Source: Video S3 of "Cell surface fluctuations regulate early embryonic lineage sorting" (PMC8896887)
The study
The authors isolate inner cell masses from mouse blastocysts, dissociate them, and compare the mechanics of precursors of the epiblast (pEPI) and primitive endoderm (pPrE), which start intermixed and later separate.

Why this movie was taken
It belongs to a set of live recordings of single pEPI and pPrE cells with or without FGF2, the signal that instructs primitive endoderm fate. It shows a pPrE cell from an E3.75 mTmG+/- Pdgfra-H2B-GFP/+ embryo on a poly-D-lysine-coated dish, probably with FGF2 (25 ng/ml). Left: bright field. Right: fluorescence, with membrane (mTmG tdTomato) in white and the Pdgfra H2B-GFP reporter, a nuclear marker of the primitive endoderm lineage, in green. One confocal plane through the middle of the cell, every 10 s for 5 min; the clock reads min:s. Scale bar 5 µm.

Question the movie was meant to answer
How does the outline of a single isolated pPrE cell behave over five minutes in this condition?

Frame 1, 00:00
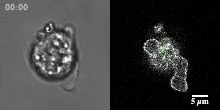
This is a single primitive endoderm precursor, taken from the inner cell mass and stripped of its neighbours, so its outline now depends on its own cortex, internal pressure and membrane-cortex attachment. Actomyosin beneath the membrane normally keeps such a cell round. In other cells, where the cortex tears or the membrane detaches, pressure drives cytoplasm out as a bleb within 10–30 s; actin then reassembles under the bare membrane and myosin is thought to pull it back over a minute or two (PMC4632591). The recording asks how active this surface is, probably while FGF2 is supplying the signal that instructs primitive endoderm fate.

The cell already has large protrusions. From its granular body, about 14 µm across, a waisted extension of roughly 11 µm reaches out, smooth and clear with organelles apparently held back, as expected for blebs; perhaps one bleb grew out of another. On the opposite side tdTomato outlines a round lobe of 4–5 µm that lies within the bright-field outline, so it is probably a bleb on the upper or lower face of the cell. Another clear lobe stands near the cluster of granules that projects from the body. The Pdgfra H2B-GFP signal is weak but lies within the body, supporting primitive endoderm identity. The lobes have sharp membrane rims while the body looks diffuse and its tdTomato section is narrower than the bright-field body, so this plane probably cuts the cell toward one pole. One frame cannot show whether the lobes are growing, retracting or stable, nor exclude damage from dissociation.

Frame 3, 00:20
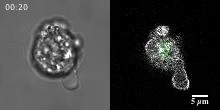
The cell's surface is remodelling within seconds, as pressure-driven blebbing would predict. Its top edge bulges outward by about 2 µm relative to the body, mostly in the first 10 s, and its outline now encloses the granular cluster that had projected there. Such a broad, fast advance probably reflects local weakening of the cortex or its membrane attachment. On the adjacent flank, an earlier clear lobe is lost from view while a small bulge appears lower down, either newly formed or the same lobe displaced. The whole body also drifts by somewhat under 1 µm, so it is not firmly held by the dish.

The long extension behaves differently: its swollen, tdTomato-outlined tip stays about the same size while the portion behind it tapers, perhaps as the recovering cortex tightens there.

The rounded lobe on the cell's face loses its closed inner membrane boundary, but its outer arc barely moves, so this may be merging with the body or a shift relative to the focal plane rather than retraction.

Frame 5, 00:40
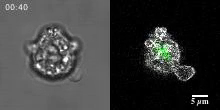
The cell is still blebbing, and new protrusions appear while older ones change. A fresh bulge emerges within 10 s on the shoulder opposite the earlier small one and persists. By 00:40 tdTomato outlines a small ring of about 2–3 µm on that side, probably part of the same bleb. The top narrows into a dome between the two shoulder bulges and lowers by about 1 µm relative to the body, probably as the cortex re-forms and tightens there.

The long extension shortens at its neck and swings sideways about its base. Its tip is smoothly rounded at 00:30 but angular at 00:40, without clear shrinkage. Slack membrane gaining a contractile cortex would look like this, so retraction may be starting, though rolling of a loosely attached cell could also swing it.

The other rounded lobe has lost its rim altogether, through retraction or leaving the plane. H2B-GFP more than doubles within 20 s, too quickly for new expression, so the nucleus has probably moved into the plane.

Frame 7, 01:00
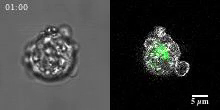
The cell now shows both halves of the bleb cycle at once: one bleb inflates as others withdraw. A clear, rounded bleb appears beside the top granular cluster by 00:50 and grows to about 3–4 µm by 01:00. It has no matching tdTomato ring, so it probably lies outside the confocal plane. The dome pulls back around the cluster, leaving those granules projecting again. The shoulder bulge present since 00:20 keeps its size until 00:50 and is reduced to a low bump by 01:00, consistent with cortical reassembly and contraction. The opposite flank broadens, with a second small bulge lower down.

The long extension is retracting: it loses its neck and shrinks from about 6.5 to 4.5 µm, becoming a round lobe against the body. Its bright-field edge also draws inward, which argues against a focus change alone. Myosin probably drives the shortening, pushing cytoplasm back into the body; whether that pressure feeds the new bleb cannot be told here.

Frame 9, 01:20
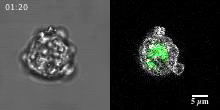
The cell keeps blebbing, with retraction most visible where the long extension stood. Its tdTomato ring shrinks from about 4.5 to 3.5 µm and loses its crisp rim, while in bright field the clear lobe becomes a dense, refractile bump by 01:10. Membrane crumpling as a rebuilt cortex contracts would explain this, although a focus shift may contribute. The bleb beside the granular cluster stops growing and settles lower against the body, while the surface across the cluster swells outward. On the opposite flank, the two bulges give way to one tapered projection. The small shoulder bulge, a minute after it first showed, is still there at 01:20: either its retraction has paused or it has re-inflated slightly.

H2B-GFP brightens and a second patch becomes distinct. More of a folded or lobed nucleus probably entered the plane; one section cannot exclude a fragmented nucleus.

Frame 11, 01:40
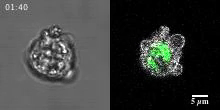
The cell again inflates and withdraws blebs at the same time, and the sites change. On the shoulder beside the granular cluster, a tdTomato ring about 4 µm wide appears within 10 s and grows to 4.5–5 µm by 01:40, with a thin, smooth rim and a clear interior, as expected for membrane pushed off its cortex. It may be the bleb seen there in bright field since 00:50 expanding into the plane, or a new one beside it. A second ring, about 3 µm, forms on the opposite shoulder.

The shoulder bulge just below the large new bleb collapses: its tdTomato arc becomes thick and crumpled at 01:30, then flattens, and its bright-field outline disappears. The remnant of the long extension shrinks slightly, to about 3 µm, and settles against the body, while the tapered projection withdraws. Cortical regrowth and myosin contraction probably drive these retractions.

H2B-GFP keeps its two-patch pattern, so the nucleus seems not to be rearranging as quickly as the surface.

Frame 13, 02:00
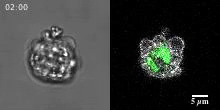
The cell's blebbing now concentrates on the side bearing the granular cluster, where three neighbouring blebs stand side by side. By 01:50 a smooth tdTomato arc, about 4–5 µm wide, bulges at the base of the cluster. It then narrows slightly, while the shoulder bleb to one side inflates steadily from about 3 to 4.5 µm over the 20 s. The large bleb on the other shoulder has stopped growing at about 5 µm, and its rim begins to look beaded, perhaps as actin returns beneath the membrane. A locally weaker cortex could explain this clustering.

The remnant of the long extension nearly finishes withdrawing. Dense tdTomato gathers across its base at 01:50, then lies as a flattened patch by 02:00, while the bright-field corner rounds off, consistent with excess membrane folding as the cortex contracts. Just beside it a faint clear lobe starts to rise from the flank in bright field at 02:00, still without a tdTomato rim, so the clustering is not exclusive.

The granular cluster persists in bright field while its tdTomato fades, so it has probably left the plane. The two H2B-GFP patches remain, though the smaller elongates.

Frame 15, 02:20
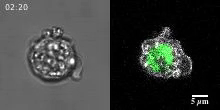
The cell's blebbing shifts site: the three blebs beside the granular cluster withdraw while the flank bleb that began in bright field at 02:00 inflates fully. By 02:10 tdTomato outlines it as a round bleb of about 4–5 µm beside the dense membrane patch left by the long extension; by 02:20 it is about 6 µm along the body. Its clear interior and its growth within 20 s fit pressure pushing membrane off the cortex, perhaps at a weak spot bordering the contracted remnant.

The large shoulder bleb shrinks by 02:10 and flattens by 02:20; the middle one has already merged into a broad edge. The opposite shoulder bleb shrinks more slowly, with bright membrane gathering inside it, consistent with cortical contraction. These withdrawals may have displaced cytoplasm into the new bleb, but timing alone cannot show it.

The H2B-GFP patches now join around a darker centre, favouring one folded or lobed nucleus over fragments.

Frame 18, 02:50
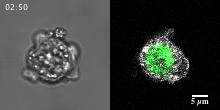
The cell enters another burst of blebbing: clear lobes inflate on both shoulders within 10 s and persist, and a third of about 4 µm appears on the lower flank, opposite the older flank bleb, between 02:40 and 02:50. None has a matching tdTomato ring, so these blebs probably lie above or below the confocal plane. Blebs have thus returned to the region beside the granular cluster within about 10–20 s of the last ones flattening, perhaps because the cortex there rebuilds weakly.

The older flank bleb stops growing, and its tdTomato rim brightens, then draws inward by about 1 µm, while its bright-field outline turns angular. Cortex is probably re-forming there and beginning to contract, more slowly than in earlier blebs. The opposite shoulder bleb finishes flattening into a bright membrane patch. Within the dense patch left by the long extension, a small bright tdTomato ring of about 2 µm is clear at 02:30 and 02:40, so the remnant is not a flat fold but keeps a tiny bulb of membrane.

H2B-GFP now forms a nearly closed ring about 8–9 µm across, strengthening the case for one nucleus. Its dim centre contains some tdTomato, suggesting a cytoplasm-filled indentation.

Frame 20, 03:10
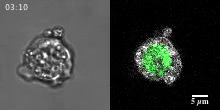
The cell is mainly in a withdrawal phase, pulling in several blebs while starting smaller ones. Both shoulder blebs flatten by 03:00 and are gone by 03:10, about 40 s after they appeared, leaving a smooth bright-field outline beside the granular cluster. The older flank bleb takes longer: a minute after it inflated, its thin tdTomato rim has broken up, its clear interior has filled with membrane signal, and it has settled against the nucleus-bearing body. Cortical regrowth and myosin contraction would explain both, with excess membrane folding inward.

The small membrane ring at the long extension's remnant, already present half a minute earlier, now stands out from the body at 2–3 µm across, with a bright-field bump beneath it, and blurs by 03:10. A pushing-out of this small bulb would fit, so pressure may still move membrane at a contracted site. A broader, low bulge forms on the opposite flank, while the lower-flank bleb there persists.

The whole cell, nucleus included, shifts about 1 µm, suggesting loose attachment. H2B-GFP keeps its dim-centred ring.

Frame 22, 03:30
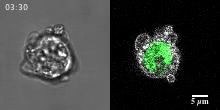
The cell starts another round of blebbing close to sites it has used before. Both shoulders beside the granular cluster were smooth at 03:10. By 03:20 one carries a thin-rimmed tdTomato ring of about 4 µm, which widens to about 4.5 µm by 03:30. A smaller bleb, about 3 µm, emerges on the other shoulder by 03:30. Faint clear lobes match both in bright field, so these are true protrusions. The cluster has meanwhile moved clockwise around the outline, apparently as the whole body turns, so relative to the cluster the new blebs sit roughly 2–3 µm from the earlier ones. Shoulders that stay prone to blebbing, probably from weak membrane-cortex attachment, remain possible, but the match is regional rather than exact; folded membrane at the base of the larger bleb could supply its surface.

At the long extension's remnant, the small ring is sharp again at about 2.5 µm and holds its size. It has kept nearly this size for about a minute, far steadier than the blebs around it. Its narrow base suggests a tight neck, but one plane cannot show whether it is pinching off. The lower-flank bleb turns from rounded to angular, so retraction may be starting.

The H2B-GFP ring opens into a horseshoe, further supporting an indented nucleus.

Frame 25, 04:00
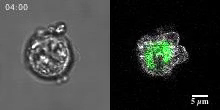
The cell now rounds up in outline while its blebbing moves to one side. The lower-flank projection, already angular at 03:30, withdraws by 04:00, about 70 s after it appeared, confirming the retraction suspected earlier. The larger shoulder bleb also completes a cycle: its thin tdTomato rim roughens by 03:50, then collapses into a dense, crumpled patch by 04:00. Cortical regrowth and myosin contraction probably drive both.

Meanwhile, the other shoulder bleb expands from about 3 to 5 µm and keeps a thin rim, so its cortex has probably not yet rebuilt. Next to it, a new bleb pushes out about 4 µm within 10 s, matched by only a faint bright-field lobe. Membrane signal inside it could be folds or two adjoining blebs.

At the long extension's remnant, the small ring crumples and disappears from the plane while bright field shows a second tiny bead beside the one seen at 03:30; whether the bulb is breaking up or a hidden part has come into focus is unclear. The H2B-GFP horseshoe persists through this remodelling, though its signal has dropped by about a fifth, as a nucleus starting to leave the plane would give.

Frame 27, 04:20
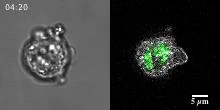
The cell trades one bleb for another along the same side: the shoulder bleb withdraws while its neighbour keeps opening. The shoulder bleb's tdTomato ring narrows from about 5 to 4 µm by 04:10, then collapses into diffuse membrane by 04:20, roughly 50 s after it emerged, consistent with cortical regrowth and contraction. The adjacent bleb loses most of its internal membrane signal by 04:10 and gains a smooth rim, which favours unfolding membrane in one bleb over two adjoining blebs. It then broadens at its base to about 6 µm without reaching much farther out. Cytoplasm from the collapsing neighbour may help fill it, and its angular, brighter tip hints that cortex is returning.

Beside the granular cluster, the other shoulder swells in bright field without a clear tdTomato ring, probably out of plane. At the long extension's remnant, the body tapers toward a single remaining bead, suggesting it is still attached. The H2B-GFP horseshoe thins at its bridge and its signal has halved since 03:30, while the tdTomato section has shrunk by about a fifth although the bright-field body has not. The plane is therefore probably sliding off the nucleus toward one pole, so part of the shoulder bleb's disappearance could also be loss from the plane.

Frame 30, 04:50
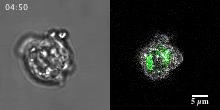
The cell keeps cycling: the flank bleb withdraws while a broad new swelling spreads around the opposite shoulder. The flank bleb keeps its thin tdTomato rim until 04:30 as it narrows to a point. By 04:40 its clear interior fills with membrane signal, and by 04:50 its tip has drawn in by about 1.5 µm, nearly 50 s after it emerged. In bright field its thin outline fades while a refractile bump stands at its lower edge from 04:30, much as the long extension looked while it shortened. This supports the cortical return suspected from its angular tip, with contraction folding excess membrane inward. The tdTomato section is still shrinking, so leaving the plane probably accounts for part of the change.

The shoulder swelling beside the granular cluster advances the outline by 2–3 µm, mostly within 10 s at 04:30, then extends sideways to become one smooth, clear crescent by 04:40. Membrane-cortex detachment probably spread along the surface, or neighbouring blebs merged. It lacks a matching tdTomato rim, so it is probably out of plane. A diffuse tdTomato cap near the cluster at 04:50 may be another bleb grazing the plane.

The last bead at the long extension's remnant blends into the body, suggesting reabsorption, though defocus is possible. H2B-GFP is again almost two patches and dimmer, as an indented nucleus leaving the plane would give.

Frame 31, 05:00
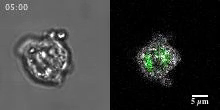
The cell ends the recording still between bleb states: the flank bleb continues to withdraw while the broad shoulder swelling stalls. The flank bleb's tip draws in by roughly another 0.5 µm and its interior fills with dense tdTomato, with a smoother bright-field flank, consistent with a contracting cortex folding surplus membrane. The clear crescent keeps its size, so pressure and the recovering cortex may be near balance there.

At the tapered corner, probably the long extension's remnant, a diffuse tdTomato patch of about 3 µm appears without a rim or a new bright-field lobe. Existing membrane entering the plane explains this better than fresh blebbing, and weakens the earlier suggestion of reabsorption. H2B-GFP remains in two patches, with about a third of the signal it had at 03:00, and the body's tdTomato is diffuse again as at the start, so the plane probably lies toward a pole once more.

Over five minutes, this cell blebs continually without settling into a stable round outline; the blebs that could be followed often last about 40–70 s. Whether FGF2 contributes cannot be judged from this cell alone.

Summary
This isolated primitive endoderm precursor blebs throughout the recording. In other cells, pressure inflates blebs where the membrane detaches or the cortex tears, then actin reassembles and myosin is thought to retract them (PMC4632591). The shapes here fit that cycle, but actin and myosin are unlabelled. At 00:00 the cell carries a roughly 11 µm extension, which shortens to a small lobe by 01:20 and a flattened membrane patch by 02:00; a steady 2–3 µm bulb of membrane remains there from 02:30 to 03:40. Meanwhile smooth, thin-rimmed tdTomato blebs of 3–6 µm inflate within 10–20 s, often at different sites: shoulders beside the granular cluster (01:40–02:00), flank (02:20), shoulders again (03:30), then shoulder and flank (04:00); clear blebs outside the plane rise on both shoulders at 02:30. Their rims roughen and fill with membrane signal as they withdraw, often within 40–70 s. By 05:00 the flank bleb is retracting while a broad clear swelling has stalled on one shoulder. The cell also moves relative to the plane: the tdTomato section and H2B-GFP are small at the start, largest at about 03:00–03:30 and small again at the end, while the bright-field body keeps its size. Some rims therefore appear or vanish by sectioning alone.

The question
The movie answers the question for this cell. Its outline is highly dynamic: clear lobes grow and withdraw asynchronously, and no stable round shape persists. The long extension at 00:00, its shrunken remnant at 01:20, the flank bleb at 02:20, the paired blebs at 04:00 and the broad shoulder swelling at 05:00 show this best. In the companion recordings of single cells, two without nuclear H2B-GFP (presumably pEPI) and one H2B-GFP-positive pPrE cell, outlines are calmer. The membrane radius, scaled for cell size, varies over time by about 13% here, against 5% and 3% in the H2B-GFP-negative cells and 5% in the other pPrE cell. Sectioning inflates the figure here, but the bright-field outline also fluctuates most in this cell. The other pPrE cell still forms repeated small blebs. If it is the one without added FGF2, as file order suggests, the contrast fits FGF2 raising surface activity; one cell per condition cannot show it.

Out-of-plane lobes and 10 s sampling limit counts and lifetimes. Dissociation itself is another cause: human ES cells, fibroblasts and, less extensively, mouse ES cells bleb after dissociation and before attaching (PMC6414319). There, healthy blebs in human ES cells retract in about 22 s and apoptotic ones in about 64 s on average, so the lifetimes here do not exclude early cell death.

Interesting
1. Blebs return to the region beside the granular cluster (01:40–02:00, 02:30, 03:30, 04:00). Membrane-cortex attachment may be persistently weak there. The recurrence is regional: because the body slowly turns, successive blebs sit about 2–3 µm apart relative to the cluster. Cause uncertain. Volumetric imaging with F-actin and phospho-ERM reporters, then constitutively active ezrin, would test this.

2. H2B-GFP shows a ring or horseshoe around a dim centre (02:50–04:00), but two patches at 01:40 and 05:00, when less of the nucleus is in the plane. An indented nucleus viewed at changing depths is likelier than rapid reshaping, though a fragmented nucleus is not excluded. The other pPrE cell shows no such hole in the frames compared. A live DNA dye, lamin label, z-stacks and a caspase reporter would distinguish these.

3. The granular cluster persists in bright field to 05:00 while nearby blebs come and go. It travels about 40° around the outline as the body's granules turn by about 35° the same way, so it is probably attached and the whole cell rolls slowly. It may be a stable protrusion, an attached fragment or a polar remnant of the surface; confidence is low. Photobleaching a cytoplasmic dye would test continuity with the body, and annexin V and polarity markers would test its origin.

